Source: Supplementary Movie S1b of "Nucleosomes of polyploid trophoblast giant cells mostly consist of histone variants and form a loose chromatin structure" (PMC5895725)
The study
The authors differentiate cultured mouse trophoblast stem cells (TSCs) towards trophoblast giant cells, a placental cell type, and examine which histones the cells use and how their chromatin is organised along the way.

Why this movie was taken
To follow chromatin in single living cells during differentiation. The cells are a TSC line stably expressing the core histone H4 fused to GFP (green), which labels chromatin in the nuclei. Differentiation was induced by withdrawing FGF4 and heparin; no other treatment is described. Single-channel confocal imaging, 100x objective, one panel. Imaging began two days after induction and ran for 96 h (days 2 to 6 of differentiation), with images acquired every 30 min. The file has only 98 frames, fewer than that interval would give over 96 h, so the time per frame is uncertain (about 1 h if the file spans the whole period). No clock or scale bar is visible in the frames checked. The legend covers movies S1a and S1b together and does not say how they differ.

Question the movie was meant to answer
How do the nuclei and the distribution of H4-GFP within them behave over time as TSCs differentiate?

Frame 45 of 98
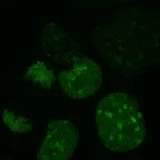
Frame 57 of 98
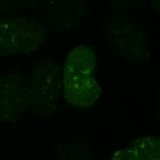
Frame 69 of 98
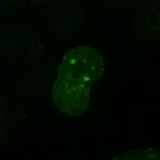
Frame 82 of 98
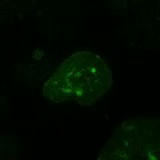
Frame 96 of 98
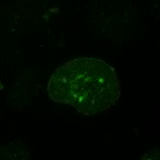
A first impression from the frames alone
Dense chromatin moves from the rim to an interior cluster during the long interphase. Seen: several early nuclei carry thick H4-GFP strips or clumps along the envelope (frames 7, 19, 20). From about frame 74 the central nucleus instead collects strands and foci into a cluster around a dim patch, while much of its rim becomes almost free of bright foci (clearest in frames 85-96). Notes give the dense share of the section as about 7% before and 14% at frame 82. Inference: in this non-dividing nucleus heterochromatin may detach from the lamina and collect around a nucleolus, so chromatin gathers inward rather than loosening. This would be a positional change that a simple loosened-or-compacted measure would miss. It is one nucleus in one optical section, so a shifted plane could contribute.

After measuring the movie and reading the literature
Chromatin clumps mostly start inside the nucleus
In the one future placental giant-cell nucleus followed to the end of this film, the bright chromatin clumps already lay mostly inside it just after its last division, so the film does not show chromatin leaving the outer edge, although a small inward shift late on cannot be excluded.

This movie has one section, no lamin or nucleolus marker, and one nucleus followed to the end. Release from the lamina and gathering round a nucleolus therefore cannot be tested directly. The question is whether the chromatin moves as described.

The two end states are real. Some early nuclei carry bright H4-GFP clumps on the rim; the clearest is 28% dense at the rim and 2% inside. The late central nucleus has a bare rim and an interior cluster, with a depth rank of 0.80 against a median of 0.53 in early nuclei. Its dense share rises from about 9% to 15%.

The move between them is not shown. Three of three nuclei measured soon after their last division seen, two in this movie and one in S1a, were already interior, with ranks of 0.67 or more. Nothing changes at frame 74. The cluster does not contract: it spreads from 8.7 to 12.5 pixels, and its spread relative to the nucleus stays at 0.57 to 0.56. Foci do not approach the dim patch. The first reader compared different cells and cell cycles.

Some measurements point the other way. Distance from the edge, scaled to nuclear radius, rises from 0.40 to about 0.53, so growth alone is not enough. Part of this is geometry: a notch fills in, so foci beside it become deeper. Using the convex outline the rise shrinks, to 0.53 to about 0.58, but does not vanish and occurs mostly after frame 84. Foci touched the edge in 7 of 20 early frames and 2 of 20 late ones. A small late inward shift is therefore possible. A jump in brightness, area and dense share at frames 61-62 suggests a plane or encoding change.

S1a shows the reverse: rank falls from 0.73 to 0.59 and foci near the edge appear in 19 of 19 late frames. The inward trend holds in 1 of 2 nuclei.

The paper reports more foci, a GFP-poor area and nuclear growth after the last division; its Fig. 4a uses S1a and ends dispersed. Its fixed-cell panels show TSC nuclei already with interior foci and giant cells with varied layouts. PMC8279370 already reports heterochromatin missing from the giant-cell periphery, linked to lamin B1 loss, as diffusion rather than inward gathering.

The best account is growth and brightening of mostly interior foci, plus notch filling (about 65%). True release from the envelope in the long interphase remains at about 12%.

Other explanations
1. Optical plane or encoding change. For: intensity, area and dense share step together at frames 61-62; one plane. Against: interior before and after it; the late rise is after frame 84. Contributes: about 35%; main cause: about 10%. Needs a z-stack, not available.
2. Real release from the envelope, gathering inward in the long interphase. For: rank and distance/radius rise; hull rank rises late; edge contacts 7 of 20 then 2 of 20 frames; lamin B1-low giant cells lose peripheral H3K9me2. Against: rim-poor from birth, no contraction, no approach to the dim patch, no step at 74, opposite trend in S1a. About 12%.
3. Reset of layout at or before the last mitosis. For: lineage medians 0.53, 0.60, 0.57, then 0.71 in the interphase before the final division. Against: individual frames in frames 13, 15 already reach 0.74-0.76; other nuclei in frames 37-39 are rim-biased (0.47, 0.33); one lineage; TSC nuclei in the paper's DAPI panels already show interior foci. About 20%, compatible with the best explanation.
4. Cell-to-cell variety. For: S1a differs; a large neighbour keeps rim foci (dense rim 0.04, 0.07, 0.11 in frames 44, 46, 48). Contributes: about 50%.
5. Bleaching or compression hiding faint rim chromatin. For: early medians of about 100 fall to 27. Against: rim already poor in frame 44 (median 45) when a neighbour's rim foci are detected at the same brightness. About 10%.

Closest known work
PMC8279370 (opened), nearest: in TSC-derived giant cells at day 9 electron microscopy shows heterochromatin peripheral in TSCs and absent from the periphery in giant cells; 12.8% of giant cells (n = 226) lose peripheral H3K9me2; lamin B1 loss from day 6, or knockdown, goes with this. Same: rim-poor chromatin and a lamina link. Differs: fixed cells, later stage, mark diffused rather than gathered inward. What would remain new is only live timing and inward gathering, and this film does not establish either.
PMC5895725 (source, opened): more foci and a GFP-poor area, no position.
PMC12091228 (not opened, search abstract): inward repositioning of heterochromatin-rich chromosomes in neurons; same idea, other cell type.
PMC4484393 (not opened, abstract opening): chromocentre-associated domains in mouse lineages.

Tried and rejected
Loose mask filling the notch exaggerated interior placement, so re-segmented tightly. Brightest 5% of pixels instead of a threshold: rank 0.66 to 0.74, same picture. Contraction of the cluster: rejected. Approach to the darkest patch: rejected. Growth alone: rejected, distance/radius rises 0.40 to 0.52-0.54. Notch geometry: explains part, not all. My earlier wording that the rim was bare from birth: narrowed, because foci touched the edge in 7 of 20 early frames. Step at frame 74: none. The large bottom-right nucleus leaves the field; the sister was measured only to frame 50.

